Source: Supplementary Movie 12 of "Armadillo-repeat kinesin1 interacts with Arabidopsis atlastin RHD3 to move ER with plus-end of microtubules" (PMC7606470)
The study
The authors work on root hairs, single cells that elongate at their tip, and ask how the microtubule motor ARK1 (armadillo-repeat kinesin 1) and the ER membrane-fusion protein RHD3 relate to each other. They use mutants lacking ARK1 (ren9-1) or defective in RHD3 (rhd3-1), and fluorescent fusions.

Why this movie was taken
It is the reference for a comparison with the same marker in an rhd3-1 root hair. It shows a growing root hair of a ren9-1 seedling carrying gARK1-GFP, the ARK1 genomic sequence with its own promoter, fused to GFP, which supplies ARK1 in this line. Single grey channel, one panel: bright signal is ARK1-GFP, known from earlier work as a microtubule plus-end kinesin. The matching figure shows the cell cortex. Spinning disc confocal, 100x oil objective; 21 frames, 2 s apart, about 40 s. No clock, scale bar or label is printed, and the position of the root hair tip is not marked.

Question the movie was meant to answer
How do ARK1-GFP spots move in the root hair over time, in what directions and how fast?

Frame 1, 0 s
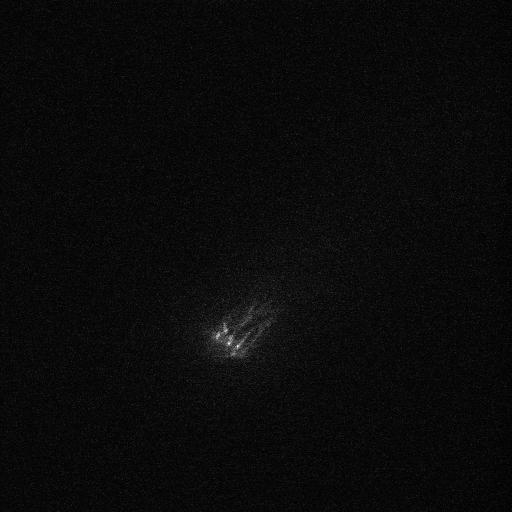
A root hair is a single cell that elongates at its tip, where actin-based transport delivers wall material while microtubules help keep growth on course. Beneath the plasma membrane, cortical microtubules grow and shrink mainly at their plus ends. ARK1 is known from earlier work to ride growing plus ends and promote their switch to shrinkage, and root hairs lacking it grow wavy or branched. Here ARK1-GFP is the supplied ARK1 in ren9-1, so its spots should report where plus ends are growing, and their paths and speeds set the reference for the hair with defective RHD3, the ER fusion protein.

At this moment ARK1 is concentrated in about half a dozen spots or short comets clustered at one end of the visible cortex, with fainter, roughly parallel streaks running back from that region. The streaks probably mark ARK1 along microtubules aligned near the hair's long axis. At least one comet has a bright head and a dimmer tail, as expected of a plus end growing toward the clustered end. That end is probably nearer the tip, but a single frame cannot establish direction or speed. Only a small patch of cortex is in focus, so the faint surroundings do not show that ARK1 is absent there.

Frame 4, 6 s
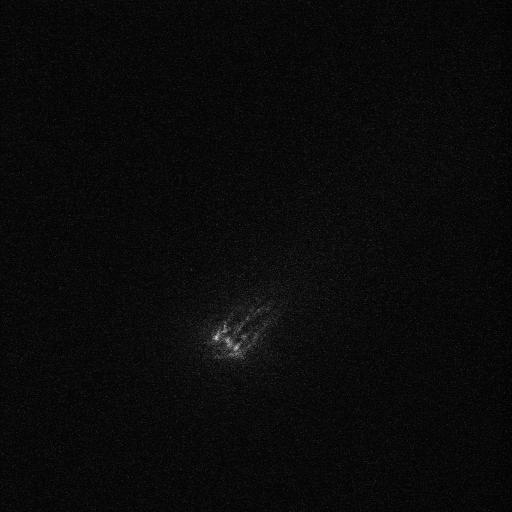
ARK1 stays at the same plus ends over these 6 s, with little travel. The main spots at the clustered end can be followed through the interval, and the two brightest shift by less than about one spot width, away from the streaks. That agrees with slow plus-end growth toward this end, but the shift is close to the uncertainty set by spot shape and noise, so it supports the earlier direction only weakly. Plus ends that have paused near the cell boundary, or that curve out of the focal plane there, would look similar.

Behind the cluster, ARK1 changes more along the microtubules. The tail trailing one comet fades, while a neighbouring streak now appears as a longer, beaded line. The beads may be ARK1 bound along the microtubule or further plus ends following on the same track or bundle; none can yet be followed from frame to frame. No spot clearly disappears, so there is no evidence yet of a switch to shrinkage.

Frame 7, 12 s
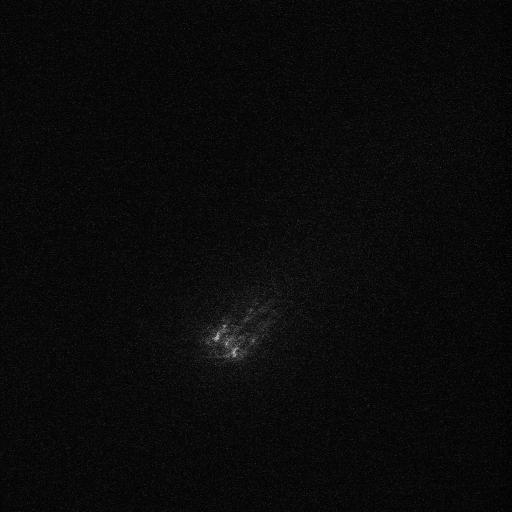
ARK1 at the clustered end now behaves differently from spot to spot, so these plus ends are probably not all growing together. The outermost bright spot stays in place throughout, which weakens my earlier suggestion that it was creeping forward; a paused plus end, or one turning out of focus at the cell edge, fits better. On the opposite side of the cluster, the brightest ARK1 signal lies about one spot width farther from the streaks and becomes elongated. Slow plus-end growth would do this, but so could ARK1 redistributing among closely neighbouring ends, because several spots crowd there in between. The spot between these two dims without travelling far, possibly through loss of ARK1 or a shift in focus.

Farther back, the beaded streak breaks into short segments, and a compact spot stands out on a neighbouring track. ARK1 binding along microtubules therefore seems changeable, but this spot has no path yet. No shrinkage can be identified.

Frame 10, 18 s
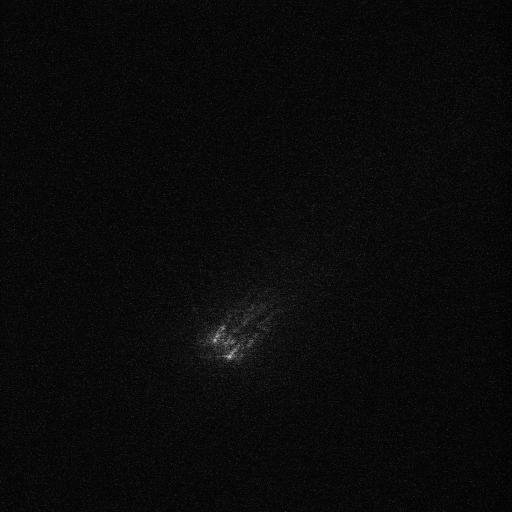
ARK1 on the side of the cluster where its signal had shifted before now forms a clearer comet, probably riding a growing plus end. Its bright head steps away from the streaks by about one spot width over 6 s, and a dimmer tail lies straight behind it along the microtubule axis. If the spot is close to the optical limit in size, that is roughly a few micrometres per minute, a lower limit if the spot is larger, and plausible for plant microtubule growth; there is no scale bar to check it. ARK1 passing between crowded ends remains possible, but the orderly steps make it less likely.

The outermost spot, which I took as paused, holds still until 14 s and then starts forward, gaining nearly a spot width by 18 s. Its plus end has probably resumed growth. The middle of the cluster does not advance with the two flanks, so drift of the whole hair explains this poorly.

Between them, the ARK1 spot spreads into a faint patch, so the plus end may have lost ARK1 or left focus. Loss of ARK1 would also be expected if that end had switched to shrinkage, but no retraction is seen. Farther back, the compact spot seen at 12 s persists and edges toward the cluster, so it is probably another slowly advancing end.

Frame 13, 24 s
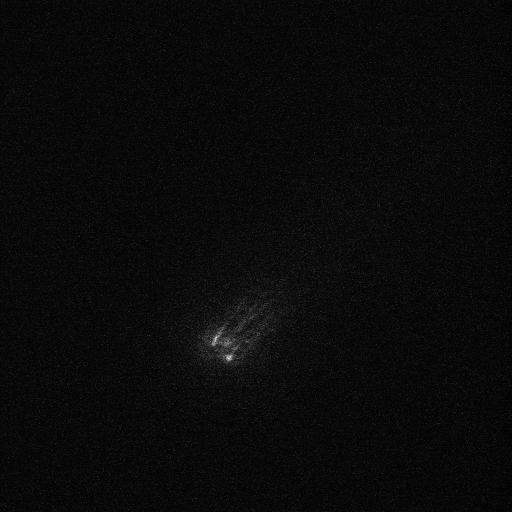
The two bright plus ends flanking the cluster have exchanged roles, so growth here appears to be set microtubule by microtubule. On the outermost flank, where ARK1 stayed still until 14 s, the beaded signal merges into a continuous comet and its head advances by about half a spot width or slightly more, away from the streaks. That fits a plus end that keeps growing after its pause. On the opposite flank, the comet that led the advance until 18 s now gains only about half a spot width while its tail fades, leaving a compact, round spot. This end has slowed to less than half its earlier pace, although a microtubule bending out of the focal plane would look similar. Because the flanks speed up and slow down at different times, drift of the whole hair is a poor explanation for the forward motion.

Between them, ARK1 remains a diffuse patch with no trackable end. Farther back, faint parallel tracks look more continuous, probably ARK1 along microtubules. The compact flank spot neither retracts nor disappears, so there is still no sign of shrinkage.

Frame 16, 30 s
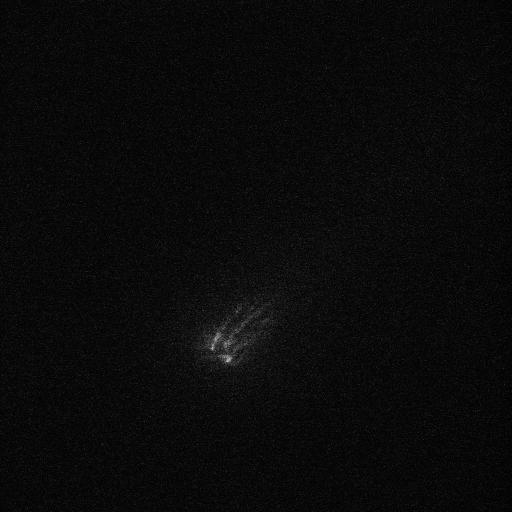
ARK1 on the outermost flank rides a plus end that is now growing faster than in the previous interval. Its head moves forward by a little over one spot width in 6 s, and the comet lies at an angle to the line of the streaks, as if the microtubule were following a curved cell surface. That would suit the cortex near the hair's dome, but the tip is not marked. The bright bead behind the head stays where it was, so ARK1 is probably also left along the microtubule as the end moves on.

On the other flank, the bright ARK1 spot creeps forward by only about half a spot width, so this end is still slow. ARK1 also builds up beside it, toward the comet flank, forming a shoulder across the main axis. The shoulder lies on the line of a faint streak that crossed the axis here in the first 12 s, so ARK1 along an obliquely placed microtubule, coming back into focus, could produce it; a second plus end arriving is also possible.

Between them, the patch regains a compact core in line with a clearer streak, so loss of its plus end now looks less likely than a temporary loss of focus or ARK1. Farther back, a small ARK1 spot stands out from 28 s, still without a measurable path. No shrinkage can be identified.

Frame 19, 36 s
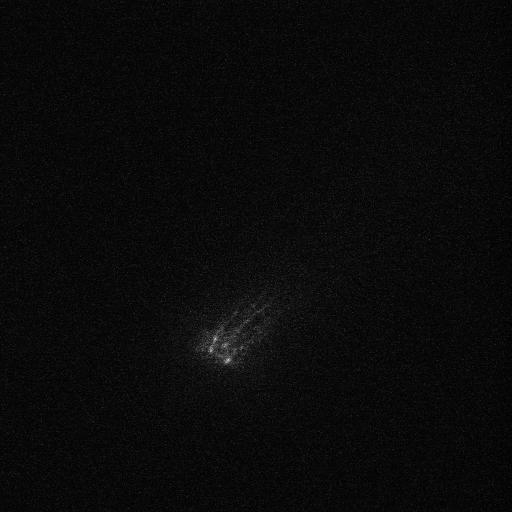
ARK1 on the outermost, advancing flank no longer forms one continuous comet: by 34 s it has resolved into two compact spots on the same track, and both remain at 36 s. The front spot keeps moving, gaining nearly a spot width in 6 s, somewhat less than in the interval before, while the rear spot stays in place. A second plus end following at the same pace would have moved too, so ARK1 left unevenly along the lattice, or a stalled second end in a bundle, fits better.

On the other flank, the bright spot gains only about a third of a spot width, while the ARK1 shoulder beside it stretches sideways at 34 s and then fades. That fits a microtubule briefly in focus better than a new end settling there. The middle patch keeps its core, so its end probably persists.

Farther back, ARK1 marks a longer, thin, beaded track. The small spot seen at 30 s is faint at 32 s but stands out again at 34 s, about one spot width closer to the cluster. It is probably a plus end growing the same way as the flank comet and at a similar speed. No retraction can be identified.

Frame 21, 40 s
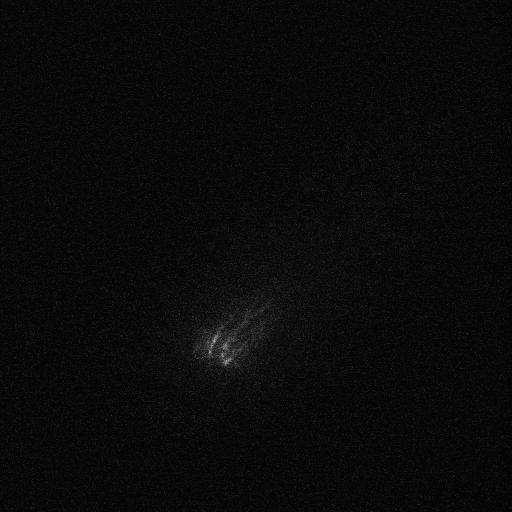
ARK1 on the outermost flank again lies along one continuous stretch of microtubule: by 38 s the two spots seen at 36 s have joined into a streak, which persists with a small, dim head at 40 s. The rear bright point has still not moved, which makes my second, following plus end less likely; uneven ARK1 binding along one microtubule or bundle fits better. The head gains between half and one spot width in 4 s, so this end is still growing and the streak lengthens behind it.

On the other flank, the bright ARK1 spot moves forward by about a third to half a spot width and trails a short tail. That is little different from its creep since 18 s, so slow growth fits better than a full pause followed by a restart; slow advance of the cell surface could contribute. The middle core hardly moves. A small spot stands out ahead of it, close to where the sideways shoulder lay, too briefly to have a path.

Farther back, the small spot followed since 28 s lies closer to the cluster at 38 s, and the parallel tracks become a little fainter as the ARK1 signal declines. The movie ends with plus ends still advancing toward the clustered end at different speeds, and no identifiable shrinkage.

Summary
The root hair keeps a group of microtubule plus ends near one end of the visible cortex. This is probably the tip side: the out-of-focus ARK1 glow trails back along the streaks and falls off sharply ahead of the cluster. ARK1-GFP marks the ends as spots and short comets, with fainter ARK1 along roughly parallel tracks behind. The two flanking ends take turns. One advances first, mainly from 6 to 18 s, then rounds up into a compact spot that only creeps forward to 40 s, with a brief sideways shoulder around 30 s. The outermost one holds still until 14 s, then advances to the end of the movie as a lengthening comet whose rear bead stays in place. Between them, a spot dims to a diffuse patch and regains a core with little displacement. Behind the cluster, a small spot moves the same way from 28 to 38 s. No shrinking end could be identified, but this is weak evidence: another plant plus-end tracker leaves the end as soon as shrinkage starts (PMC5288973), so an end that had switched could simply lose its ARK1.

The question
Largely answered for direction, roughly for speed. ARK1-GFP moves away from the parallel tracks, toward the clustered end, in the flanking comets and, taken together, in the faint spots behind; no spot could be followed backward. In the rd3-defective comparison hair (rhd3-1), the same test shows only a slight forward excess. The outermost comet advances about four spot widths between 14 and 40 s. The other flank moves at a similar speed from 12 to 18 s, then at about half of it. A spot here is probably wider than the optical limit. If the magnification matches the comparison movie and that hair is 8–10 µm wide, the fast phases are roughly 5–7 µm per minute and the slow one about 2.5–3.5. Published plus-end growth in cotyledon cells is about 7 µm per minute (PMC5443160). Without a scale bar these remain estimates.

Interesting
First, the ends start and slow at different times while the group stays clustered. The slow end moves at about the pace at which the glow around the cluster shifts forward, and at or somewhat above published root hair growth of about 1.3 µm per minute on average and 2.3 at most (PMC3792037). Ends may therefore grow quickly up to the dome and then be held to the pace of the advancing tip. Confidence is low to moderate, because the glow may move with the spots themselves. Imaging ARK1-GFP with a plasma membrane marker, and measuring spots relative to the apex, would test it.

Second, the bead behind the outermost comet stays fixed from 24 to 40 s while the head moves on, and the signal between them breaks and rejoins. ARK1 is probably left along the lattice as well as carried at the end. Confidence is moderate for the fixed bead, low for the cause, since a stalled end in a bundle would look similar. Two-colour imaging with tubulin and EB1, in thin z-stacks, would test it.

Third, the outermost comet lies at an angle to the streaks as it advances (24–40 s), suggesting that its microtubule follows the curved cortex near the dome. Confidence is moderate for the angle, low for the reason. Three-dimensional imaging with a membrane marker could show whether microtubules follow the surface.

